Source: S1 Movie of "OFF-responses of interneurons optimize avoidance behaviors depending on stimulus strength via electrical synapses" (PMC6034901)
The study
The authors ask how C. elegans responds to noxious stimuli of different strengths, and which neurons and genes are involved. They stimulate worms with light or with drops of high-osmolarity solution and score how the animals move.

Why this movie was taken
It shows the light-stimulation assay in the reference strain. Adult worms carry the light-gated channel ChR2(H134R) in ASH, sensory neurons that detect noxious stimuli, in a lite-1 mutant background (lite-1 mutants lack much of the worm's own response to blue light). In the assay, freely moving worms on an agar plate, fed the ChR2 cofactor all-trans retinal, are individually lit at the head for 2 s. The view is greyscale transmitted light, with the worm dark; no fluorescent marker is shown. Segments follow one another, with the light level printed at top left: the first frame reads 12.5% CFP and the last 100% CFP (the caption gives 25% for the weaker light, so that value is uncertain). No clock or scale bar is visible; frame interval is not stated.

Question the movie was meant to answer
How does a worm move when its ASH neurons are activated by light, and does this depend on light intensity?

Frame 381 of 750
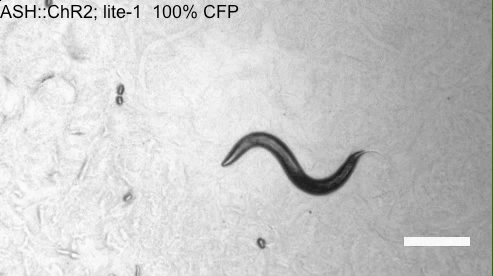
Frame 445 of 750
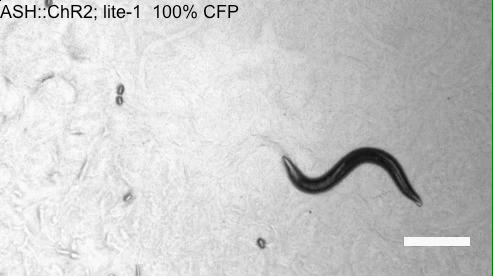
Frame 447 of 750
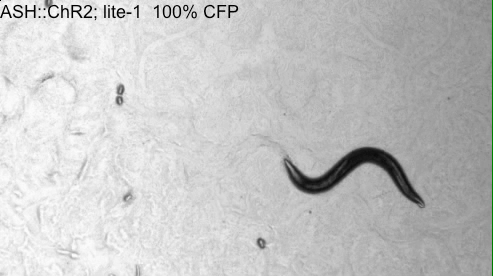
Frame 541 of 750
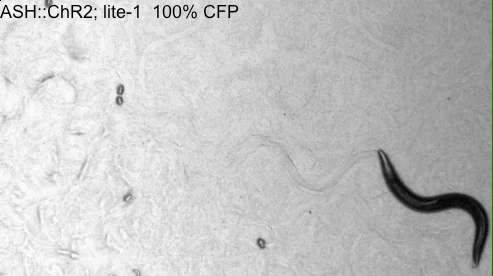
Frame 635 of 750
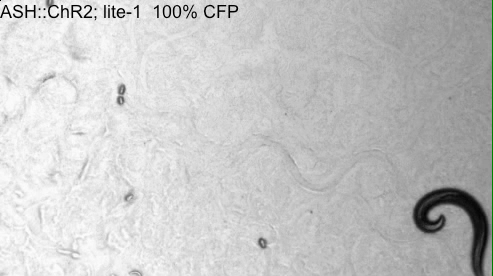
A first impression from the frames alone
After light offset the strong reversal runs on without obvious decay, then switches sharply to a turn. Seen: with the marker gone, the nose keeps retracing its groove for about four seconds (assuming the pulse is 2 s). Judged from nose positions in the sheets, backing after offset is about as fast as in the later part of the pulse. It fluctuates but does not wind down, and near frames 573-599 it gives way to head curling. Known: ChR2(H134R) closes within tens of milliseconds. Inference: the pulse may flip the circuit into a self-sustaining backward state with its own ending, rather than ASH output driving backing moment by moment. The weaker worms had nearly stopped before offset, so they may not have crossed that threshold. Slow glutamate or peptide signalling from ASH is an alternative.

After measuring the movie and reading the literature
Worm keeps backing after the light ends
In the one strongly lit worm filmed, backing continued for about four seconds after a 2-second flash on its pain-sensing neurons and then gave way to a curling turn, which fits the known persistence of worm escape movements and does not by itself show an all-or-none switch.

The limits come first. Run-on was seen in 1 of 1 strongly lit control worm, and the movies cannot test what causes it: there is no second such worm, no neural recording, and one worm per light level.

When a worm's nose meets something harmful, ASH neurons make it back away, and a strong stimulus often ends with an omega turn. Here ASH is driven by a light pulse stated to last 2 s, and the first reader noticed that the 100% worm kept backing after the light went off.

That is correct. The on-screen bar disappears exactly when the background dims, so light-off is real. Tracked in three ways, the worm then backed at about 1.27 pixels per frame for about 130 frames, roughly 4 s and 0.9 body length. Constant speed fits better than the declines tried, but all slopes are slightly negative and their intervals allow a fall of up to about half. Backing stopped as the head curled; the readouts disagree on exactly how sharply, because the nose had left its path and part of the body was out of frame. One correction: in mid-pulse the worm slowed almost to a halt and recovered before light-off, so post-light speed exceeded late-pulse speed and did not simply follow light.

The 12.5% and 25% worms had stopped before light-off, though the 25% worm made a small separate backward movement about 30 frames later. A lin-32 mutant at 100% had essentially stopped by light-off, then crept slowly.

The likeliest account is ordinary: backward-command activity outlasts the sensory input, and the turning circuit ends it. Earlier ASH work reports long reversals followed by omega turns and cites AVA and AVD calcium that falls seconds after the light while ASH calcium follows it (PMC3397962). Brief touch-neuron or heat stimuli also trigger reversals of variable length ended by a turn (PMC7338056). A strict all-or-none state is untested, and graded effects of light and pulse length argue against it. Lingering ASH signalling and an OFF response remain possible; the latter is weakened because recovery began before light-off.

The source paper partly contains this. S5C Appendix plots omega timing after light removal, with about two thirds within 1 s, so this worm is a late case and not typical. Fig 1B draws such a track. Speed after offset is not plotted in the figures opened. The observation is real, its interpretation undecided, and what is new is at most one worm's speed profile.

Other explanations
1. All-or-none, self-sustaining backward state above a threshold (the reader's idea): ~15%. For: run-on in 1 of 1 worm at 100%, 0 of 2 at weaker light. Against: one worm per level; graded dependence of speed, omega probability and reversal length on dose or pulse length in PMC3397962; graded fractions in Fig 1C. Two response classes: not testable here.
2. Lingering ASH output (slow calcium clearance, glutamate, peptide): ~12%. For: ASH was never recorded here, and the slope intervals allow substantial decay. Against: ASH calcium reported to follow the light (cited in PMC3397962); constant speed fits best, though speed could saturate.
3. OFF response at light removal re-excites the circuit: ~8%. For: ASH, AIB and AVA show OFF calcium rises after strong sorbitol (Fig 3); ASH OFF peaks last ~4 s; speed after offset exceeds late-pulse speed. Against: recovery began at ~430, about 16 frames before light-off; no light-OFF calcium recorded.
4. Artefact (bar not matching light, splice, playback rate): unlikely. Light steps agree with the bar; large frame jumps occur only at segment joins and light edges; one missing bar frame at 415 comes with no jump in worm position. Absolute seconds rest on the stated 2 s pulse.

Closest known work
Nearest: PMC3397962 (opened). Same: ASH ChR2, lite-1, head illumination, long reversal then omega turn; reversal length and omega probability depend on the pulse; cites AVA/AVD calcium outlasting ASH light by seconds. Differs: the authors conclude graded, continuing ASH drive. Its velocity figure could not be viewed, so I cannot say whether a flat post-light speed is already plotted there. Left as new: at most a per-frame speed profile of one ASH-driven run-on.
PMC7338056 (opened): brief touch-neuron or heat stimulus, flexible reversal length, turn module ends reversal. Differs: other sensory inputs; timing, not speed profile.
PMC8570696 (opened): RIM stabilises and lengthens reversals. Differs: spontaneous reversals, or optogenetic reversals in 20 s light.
PMC6161508 (opened): 2 s ASH pulses, reversal latency and duration under habituation.
PMC8139836 (opened): feedback sustaining forward runs beyond the input.

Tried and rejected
Bar misreporting the light: rejected, brightness steps agree. Splice at the bar gap (415) creating the mid-pulse slowing: rejected, no jump in position, and all three readouts slow. Decaying-speed models: all fit worse than constant, but the slope intervals still allow a fall of up to about half. Same run-on in the lin-32 movie: absent. Drop-test movie: no light offset. Not done: S4 movie (lin-32 drop test, no light offset). Literature searches gave no title or opening that reports flat post-light speed after ASH stimulation; full texts beyond the five opened papers were not read.

